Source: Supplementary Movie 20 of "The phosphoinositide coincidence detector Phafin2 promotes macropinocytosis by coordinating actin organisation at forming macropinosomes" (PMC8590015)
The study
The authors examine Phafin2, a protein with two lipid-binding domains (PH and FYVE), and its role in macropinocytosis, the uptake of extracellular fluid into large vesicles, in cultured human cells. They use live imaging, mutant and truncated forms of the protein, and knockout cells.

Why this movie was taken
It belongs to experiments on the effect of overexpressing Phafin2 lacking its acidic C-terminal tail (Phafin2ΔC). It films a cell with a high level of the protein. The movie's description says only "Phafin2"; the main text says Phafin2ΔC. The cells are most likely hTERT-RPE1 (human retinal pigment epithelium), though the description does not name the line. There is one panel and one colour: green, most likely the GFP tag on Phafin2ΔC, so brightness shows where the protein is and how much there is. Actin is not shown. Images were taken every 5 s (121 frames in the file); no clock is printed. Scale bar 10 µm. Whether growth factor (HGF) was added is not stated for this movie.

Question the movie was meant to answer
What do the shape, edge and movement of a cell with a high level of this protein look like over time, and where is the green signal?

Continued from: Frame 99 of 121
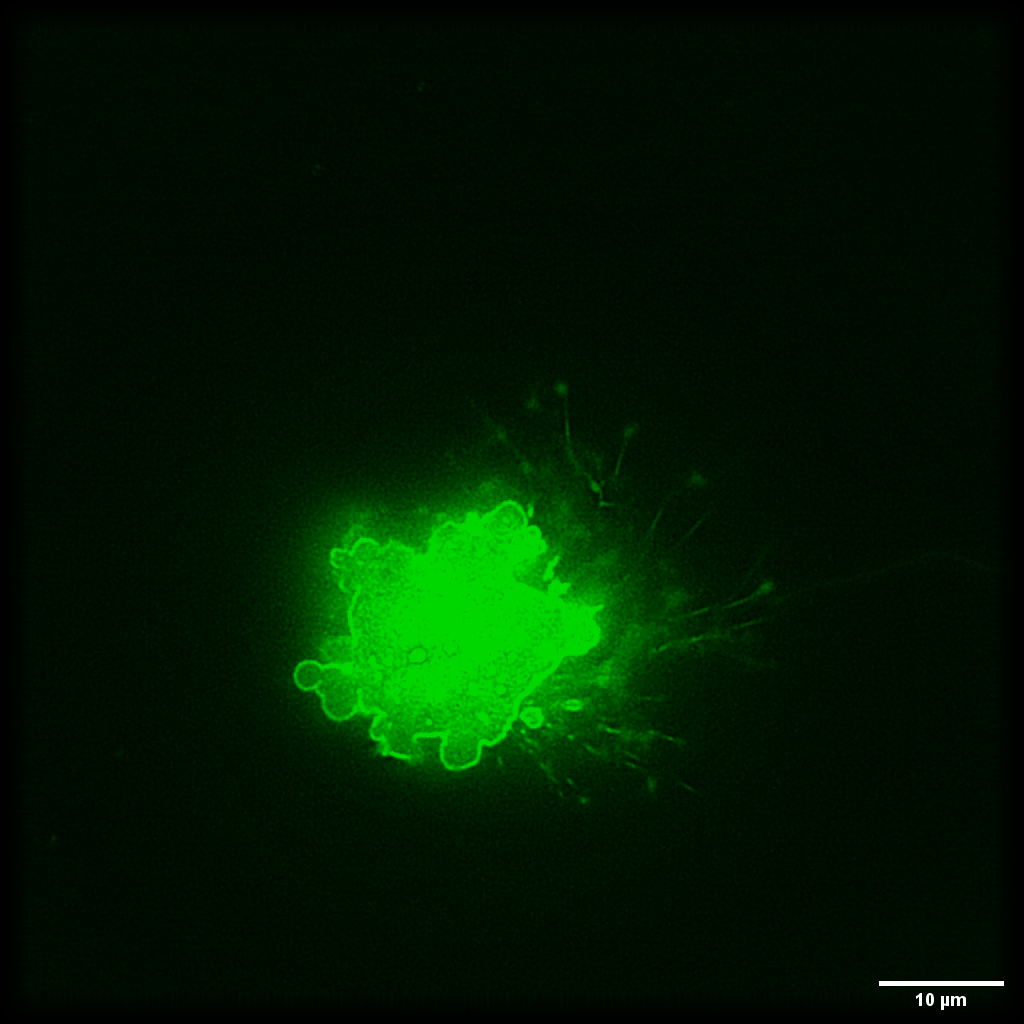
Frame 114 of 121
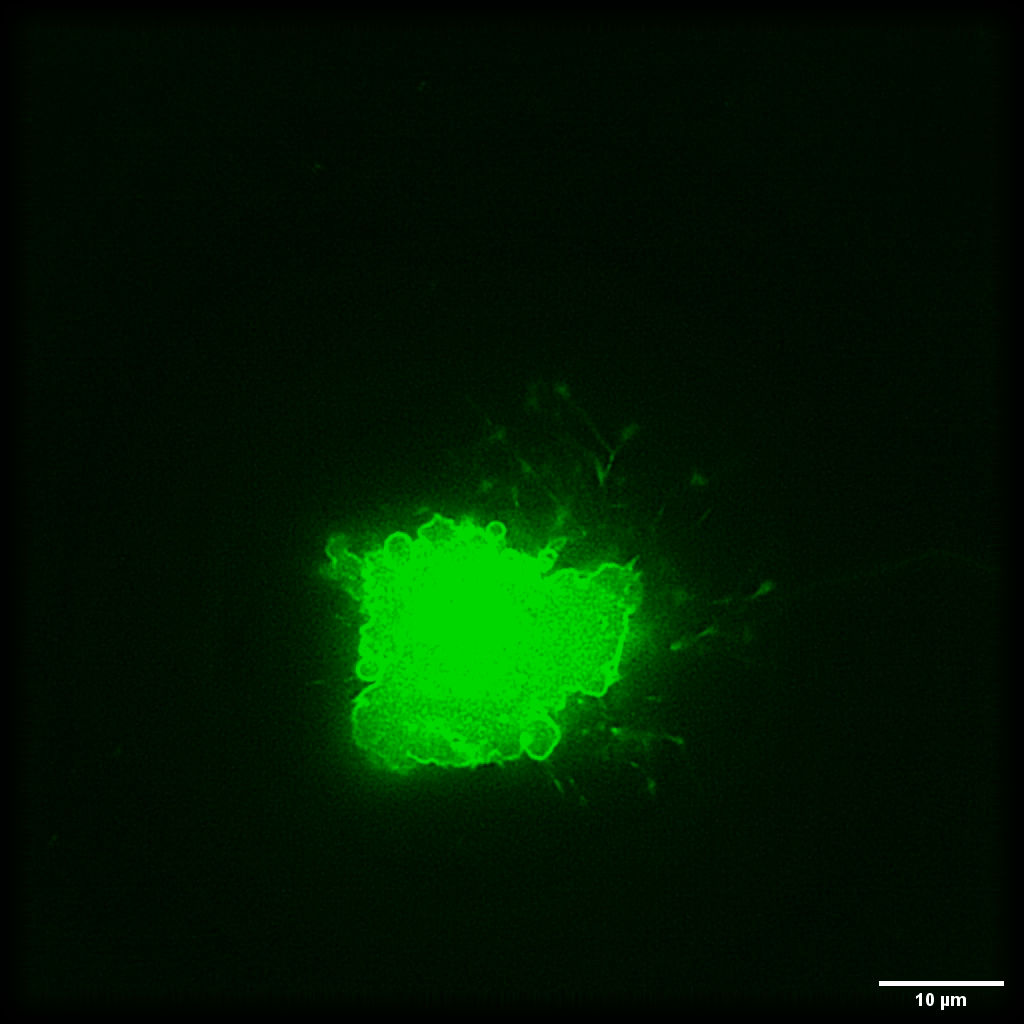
The cell now bulges on every side, including the former rear, and its body begins to move back the way it came. A rounded lobe rises at the old trailing edge within about 5–10 s. Later blebs there give way to a broad, cytosol-filled lobe reaching roughly 3 µm beyond the earlier rear tip. Its straight edge and pointed corners suggest membrane pinned at remaining attachments, although actin-driven spreading is possible.

Opposite, a 5 µm bulge flattens, fingers and knobs follow, and that edge ends about 5 µm inside the bulge's former tip. On average this side withdraws about 2 µm while the former rear gains about as much near the new lobe, so the body's centre shifts about 1.6 µm in 75 s. Cytosol pushed from one weak cortical site to another could explain this exchange, and would fit the unstable direction of amoeboid-like movement, but different blebs coming and going independently would look similar. Phafin2 still lines each bulge.

The V-shaped retraction fibres become a Y, their junction shifting about 3 µm away from the cell. This suggests slackening tension and perhaps zippering, while their outer ends stay anchored. The vesicle outline still visible early in the interval is lost in the bright body; no macropinosome formation can be followed.

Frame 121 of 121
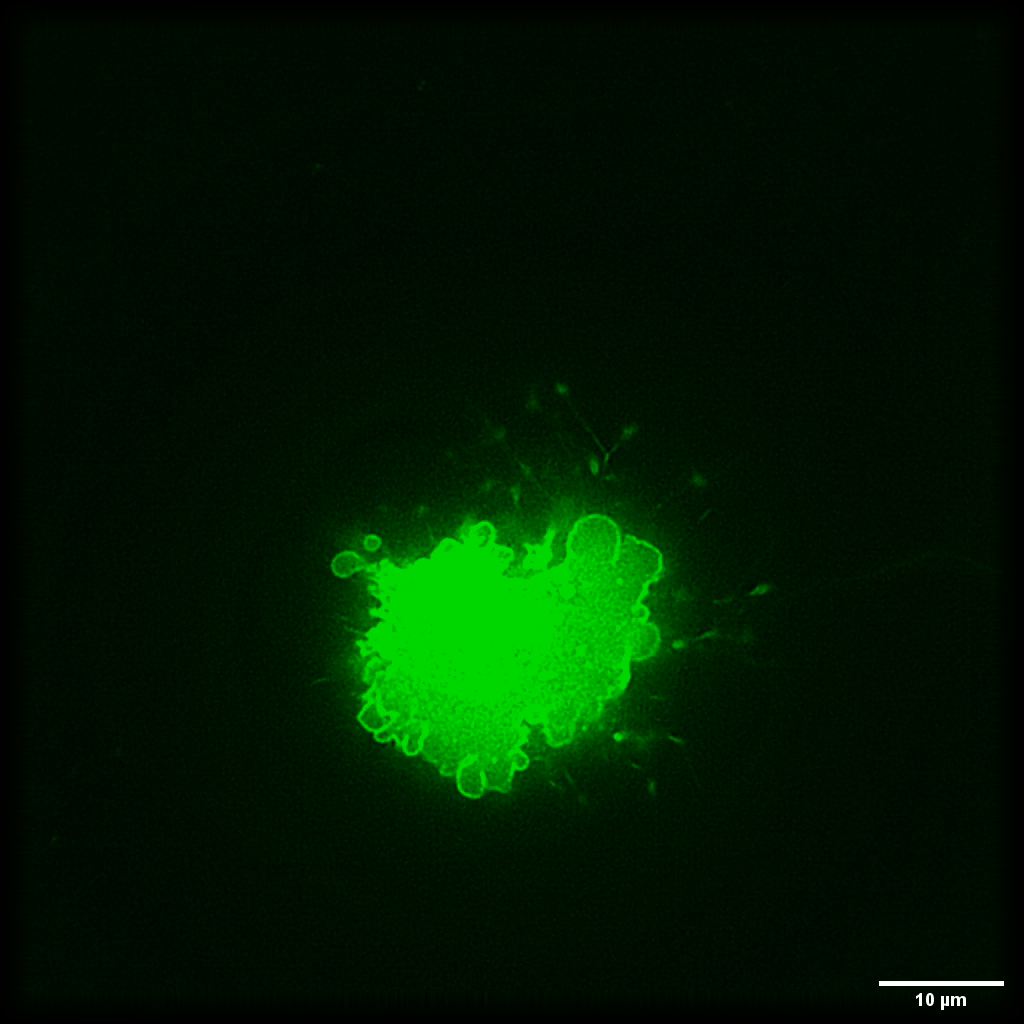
The cell ends the movie blebbing around its whole perimeter, with its body drifting toward the former rear, about 1.7 µm in 35 s. At that side, the straight-edged lobe gives way within about 15 s to rounded bulges, and a smooth bleb about 4 µm wide stands there at the end. This favours pressure-driven swelling over actin-driven spreading. Blebs there now carry the gain in ground, but 35 s is too short to call it a stable new front. On a neighbouring side, a lobe swells within 10 s, divides, broadens and shrinks to small bulges, while the smooth edge beside it crumples into 1–2 µm knobs. Fast smooth growth followed by wrinkling fits a bleb refilling with contractile cortex, though actin remains unseen.

A finger on one flank rounds into a narrow-necked bulb, and a small Phafin2-lined ring sits apart from it over the last 15 s, shifting 2–3 µm. It may have pinched off or be tethered out of focus.

Phafin2 stays inside the body and on its membrane, so the cell has not lysed. Elsewhere in this study, forcing Phafin2 onto the plasma membrane with light or rapamycin triggers retraction and blebbing. Excess protein at the membrane is therefore a likely cause here, but this one cell cannot exclude light damage or early cell death.

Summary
Phafin2 normally helps new macropinosomes pass through cortical actin by binding phosphoinositides. Here the abundant protein, probably Phafin2ΔC, fills the cytosol and lines the plasma membrane, as expected if loss of the tail frees the PH domain to bind plasma-membrane lipid. The cell changes from spreading to blebbing while it moves. At the start it has ruffle-like lobes and a rear studded with bulges. By 1:55 (frame 24) that rear has retracted into a bright mass, leaving anchored retraction fibres, while thin sheets at the front spread and fold with little gain. The cell then turns sideways, and from frame 24 to frame 84 (6:55) its body travels about 10 µm, near 2 µm/min. Smooth lobes appear first on the former front at about 3–4 min, then repeatedly on the leading side from about 4:30 (frame 55), the fastest swelling about 3.5 µm in 5 s. By 8:10 (frame 99) movement has stalled and even the rear bulges; by 10:00 (frame 121) the cell blebs all round and has drifted about 3 µm back toward its former rear. Its spread area falls by only about a fifth overall. Contraction driving cytosol under detached membrane best explains this, but actin and myosin are unseen. The membrane still retains cytosolic Phafin2, so the cell has not lysed.

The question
The movie largely answers this. It describes the phenotype clearly: frames 1 and 24 show a spread, polarised cell with lobes, thin sheets and a retracting rear; frames 54–84 show a cell moving sideways on short-lived lobes; frames 99 and 121 show a compact cell with a continually reshaped, blebbing edge. The movement is amoeboid-like: short-lived lobes, a contracting rear, and a direction that turns and finally reverses. Phafin2 is in the cytosol, on the plasma membrane and bleb rims, in retraction fibres, and on internal vesicles, clearest in frames 24 and 69. The body brightens while the cell's total signal stays nearly constant, so thickening is the simplest reading, although the brightest areas reach the display maximum. This movie alone cannot show that excess protein causes the blebbing, and light damage or early cell death remain possible. Other movies of the study support a causal role: recruiting Phafin2 to the plasma membrane with light or rapamycin triggers retraction and blebbing, and displacing Phafin2ΔC with a PI4-kinase inhibitor restores cell shape.

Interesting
1. The edge changes from thin sheets to large blebs within minutes, although small bleb-like knobs and the Phafin2 rim are present from the first frame. Cortex–membrane attachment may weaken past a threshold, or imaging may add to contraction. I am confident of the change, not its cause. Film actin, myosin and ezrin at matched light doses across expression levels, with blebbistatin and a cell-death reporter.

2. Fibre ends and beads stay anchored for minutes after the cell withdraws, and two fibres join first into a V, then a Y (frames 99 and 121). They could be migrasomes, which in other cells form at the ends or branch points of retraction fibres after a PI4P kinase gathers there (PMC10397319), or adhesion remnants; I have low confidence in either. Test with tetraspanin-4 and integrin markers and electron microscopy.

3. One vesicle can be followed from a ring with an open lumen (frame 24), through a pinhole lumen (frames 35–43), to a spot that looks filled from about frame 45 and still does in frame 99, with an outer width near 1.3 µm through most of this change. The lumen may fill with membrane or protein, or the coat may thicken, but the signal reaches the display maximum and could hide a small lumen. I am confident of the sequence, not its meaning. A macropinosome that shrinks and matures would be the natural idea, yet the steady outer size argues against simple shrinkage. Test with fluorescent dextran, a PtdIns3P probe and fast three-dimensional imaging at lower exposure.

